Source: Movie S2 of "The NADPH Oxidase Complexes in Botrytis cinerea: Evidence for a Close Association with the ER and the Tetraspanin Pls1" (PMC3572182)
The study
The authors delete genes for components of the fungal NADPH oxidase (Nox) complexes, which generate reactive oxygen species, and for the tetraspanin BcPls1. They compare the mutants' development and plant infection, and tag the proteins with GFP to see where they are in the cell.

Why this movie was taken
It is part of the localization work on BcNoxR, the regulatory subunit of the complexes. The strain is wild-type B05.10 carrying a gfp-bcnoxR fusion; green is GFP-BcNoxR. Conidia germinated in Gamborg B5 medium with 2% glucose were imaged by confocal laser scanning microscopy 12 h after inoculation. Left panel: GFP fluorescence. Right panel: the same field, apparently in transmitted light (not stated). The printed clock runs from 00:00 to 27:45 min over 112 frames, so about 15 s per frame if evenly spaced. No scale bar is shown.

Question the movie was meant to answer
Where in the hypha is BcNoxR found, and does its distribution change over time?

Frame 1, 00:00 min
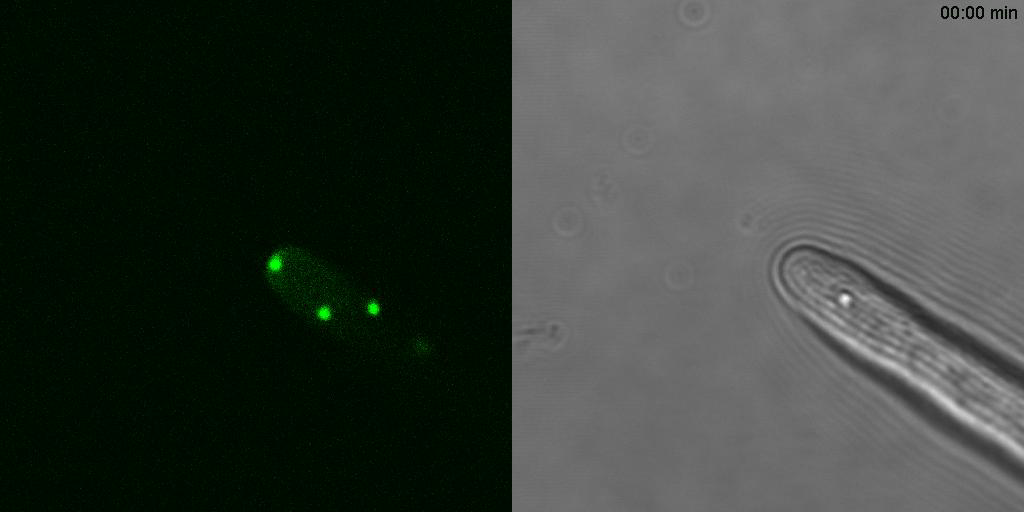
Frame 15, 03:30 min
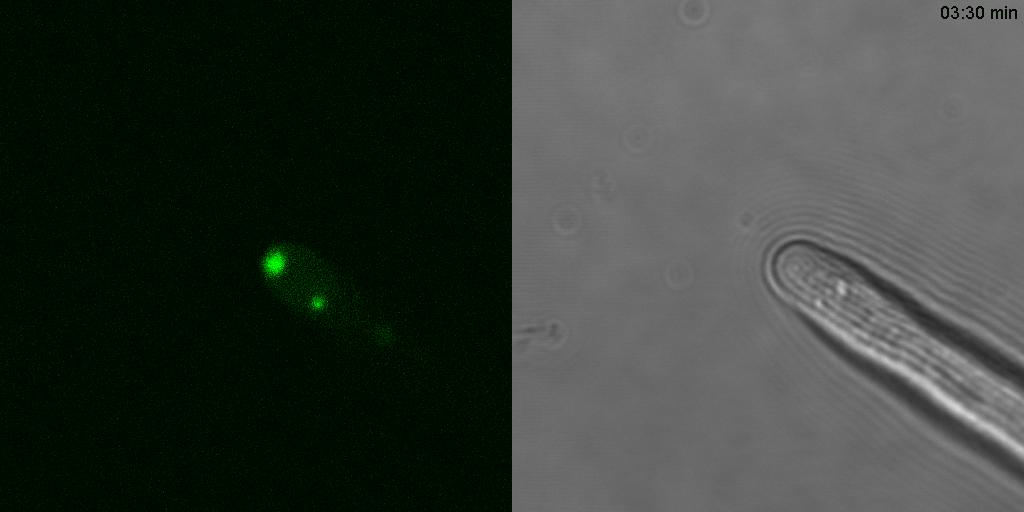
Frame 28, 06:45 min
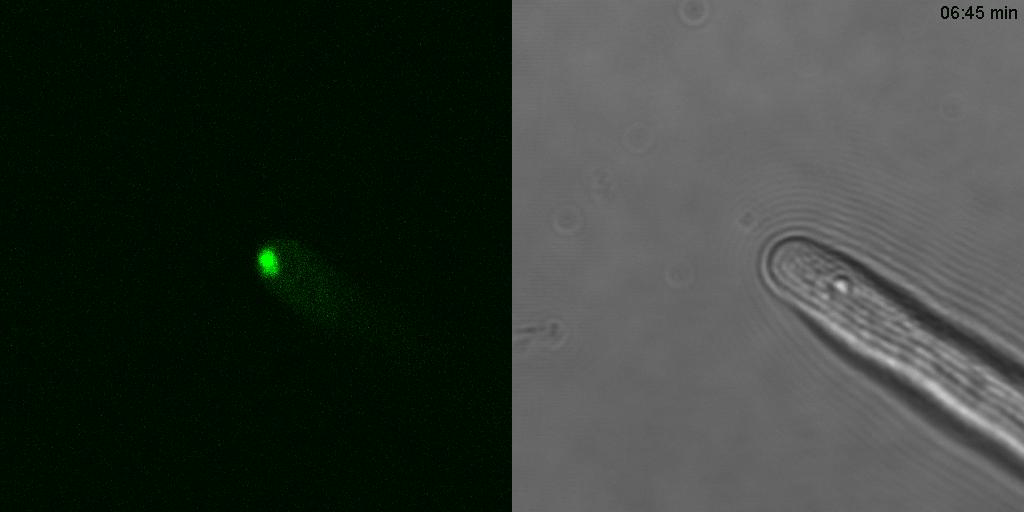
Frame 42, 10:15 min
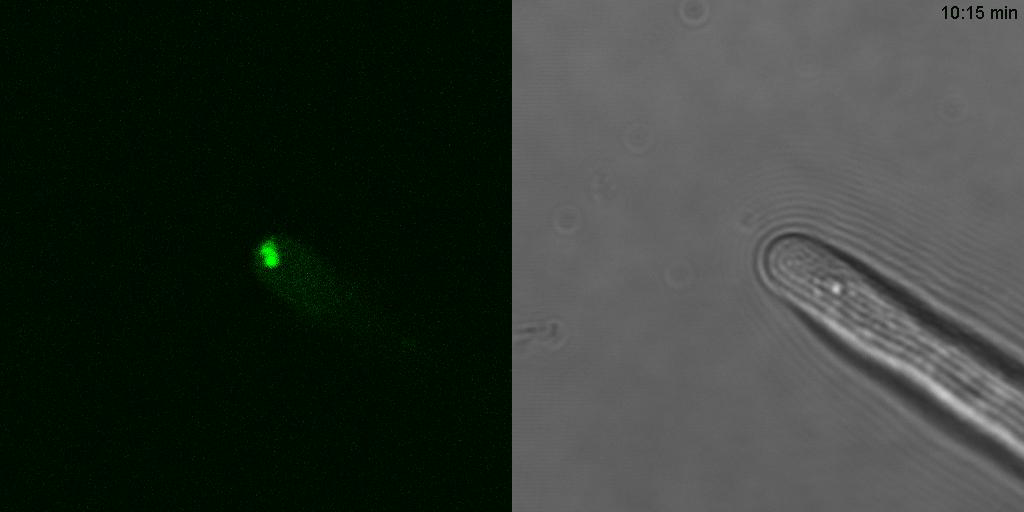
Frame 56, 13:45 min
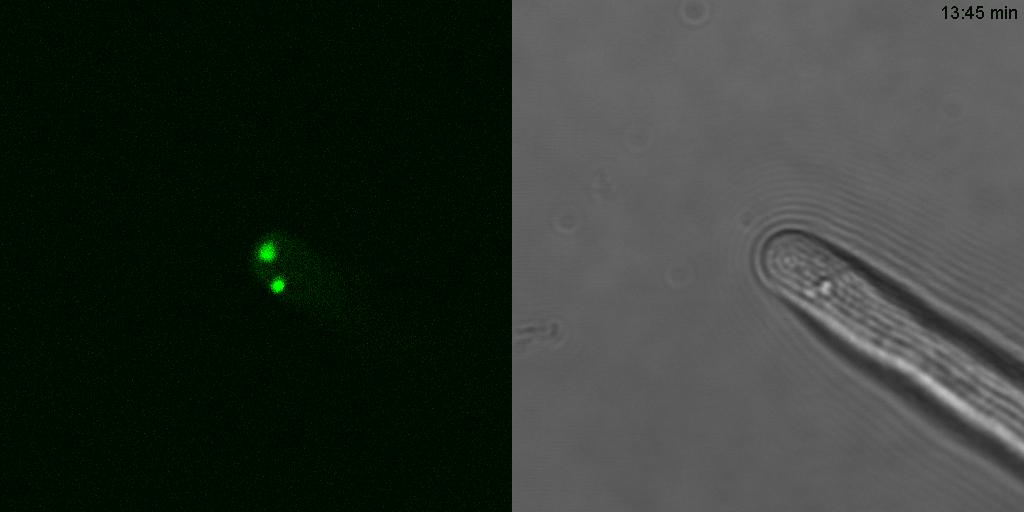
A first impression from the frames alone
The resident apical body loosens while another punctum is nearby, then is compact again after they join. Seen: the apical spot spreads into a dimmer patch with a faint crescent along the dome (frames 7-13) while a traveller waits, and is bright and compact by frame 20. It looks larger and fuzzier at frames 56-58 than at frame 54 while the third punctum closes in, then is compact and bright at frame 61. It is loose again around frame 96, just before the next union at frames 97-98. Inference: the apical assembly may cycle between a dispersed state and a condensed state, with a new punctum reseeding it, for example as vesicles are consumed and then replaced. The notes describe single episodes but not this recurrence. The alternative is optical: when the traveller is in focus, the resident body may lie at another depth.

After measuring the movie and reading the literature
Tip spot dims before granules join it
In one mold filament the bright protein spot at the tip dimmed shortly before each of five joinings with another spot, strongly only once, but it did not reliably become compact afterwards, and the movie cannot tell real loosening from movement out of focus.

What decides this finding, a z-stack, does not exist for the movie, and the half of the claim that could be tested after joining came out negative.

At the tip of one Botrytis hypha sits a bright GFP-BcNoxR body; other granules travel up and join it. The first reader proposed that the body loosens while a granule is near and is compact again once they unite. I could see the arriving granule in five joins.

The first half holds, modestly. Amplitude fell before 5 of 5 joins, by 26% before the first and 6-18% before the rest (p = 0.004 against random windows; 0.027 without the first join). Widening is significant only with the first join included. The test was built after seeing the data, and one in five windows far from joins looks similar. The first episode is plain: over frames 1-14 amplitude falls from 280 to 101, width grows, and a faint arc lies along the dome.

The second half fails. After joining, width clearly fell in 1 of 5 and rose about 20% in 2 of 5 (p = 0.51), and the body stayed two-lobed for minutes after several joins. It does brighten, as it must when a bright granule is added.

The cause is unsettled. A rear granule that was not joining anything blurred and returned in the same way (amplitude 283 to about 80 and back), with slopes like the apical body's first episode. Movement through one thin confocal plane is my leading explanation, about 45%, and it is inference. Against it, dimming precedes every seen join, and in the later episodes width grows at constant signal; the latter also happens with no partner visible (frames 61-72), which suggests baseline wobble of a lobed body. An overlay test was mixed: a dim lobe persists at frames 15-17 but is nearly gone by frame 18.

Real spreading remains possible. Figure 6C of the source paper, which cites this movie, shows BcNoxR as a cap on the dome, and Botrytis vesicles form a spot in some tips and a crescent in others (PMC12704382). But the arc holds little of the missing signal.

The source paper reports granules adding material to the tip, not loosening. Neither other movie can test it. The safe statement covers this one hypha: its tip body dims before joins, strongly once, and a dispersal-condensation cycle is not supported.

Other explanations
1. Real spreading of the apical pool along the dome, not caused by arrivals (about 20%). FOR: episode 1 with its dome arc; Figure 6C shows a BcNoxR cap; spot and crescent accumulations are known in B. cinerea. AGAINST: the in-plane arc accounts for little of the lost signal and fades before recovery.
2. Loosening tied to an approaching granule (about 20%; the full cycle with re-condensation about 8% within this). FOR: dimming before 5 of 5 joins, p = 0.004, and p = 0.027 without the first; dim frames commoner with a punctum visible. AGAINST: four of five are small; post hoc; width rise not significant without the first; no narrowing after joining (p = 0.51); radius shows no association.
3. The body is two or more granules that turn and separate, changing apparent width (about 15%). FOR: two-Gaussian fits beat one clearly at frames 25-28, 94 and 97-99; lobes at frames 17, 32-44, 91-112; constant signal in episodes 3 and 4. AGAINST: does not explain the signal loss in episode 1.
4. Bleaching, lateral drift, repeated frames: rejected (recovery; about 1 px; none found).

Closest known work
Nearest: PMC12704382 (opened, passages). Chitin-synthase-labelled vesicles in B. cinerea form a spheroid in some tips and a dynamic crescent in others, along a continuum, with 31-65 s pulses in spheroid tips and a z-stack control. Same: species, apical spot versus crescent, fluctuation. Different: marker, time scale, no large granules arriving, and it states no transition within a hypha could be observed. Left as new, if real: dimming of a BcNoxR body before granules join it, in one hypha.
PMC3572182 (source, opened): granules add to the tip; Figure 6C cap.
PMC9882835 (opened, passages): A. nidulans RAB11 vesicle signal at tips fluctuates about 10-20%, the size of the four smaller dips here; no link to arriving granules.
PMC7275032 and PMC3237463, opened: no passage on satellites merging was returned. PMC5447010, opened: BcNoxR only as a complex member.
Satellite Spitzenkörper merging is known to me from classical light microscopy; that is recall, and searches gave no open paper to test it.

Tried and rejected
Whole-field focus drift alone (granules dim at different times). Bleaching and repeated frames. Crescent as the sink of lost signal (too small; an automated dome-edge measure in a check was noisy). My own first reading that join 25 had no preceding loosening: fits show amplitude 341 to 255 and sigma 5.4 to 6.3 over frames 21-24, so it was withdrawn. Pure overlay of the newcomer on a persistent dim patch: not upheld from frame 18. Checks contained coordinate errors; their body measurements are not used and were redone in a check.

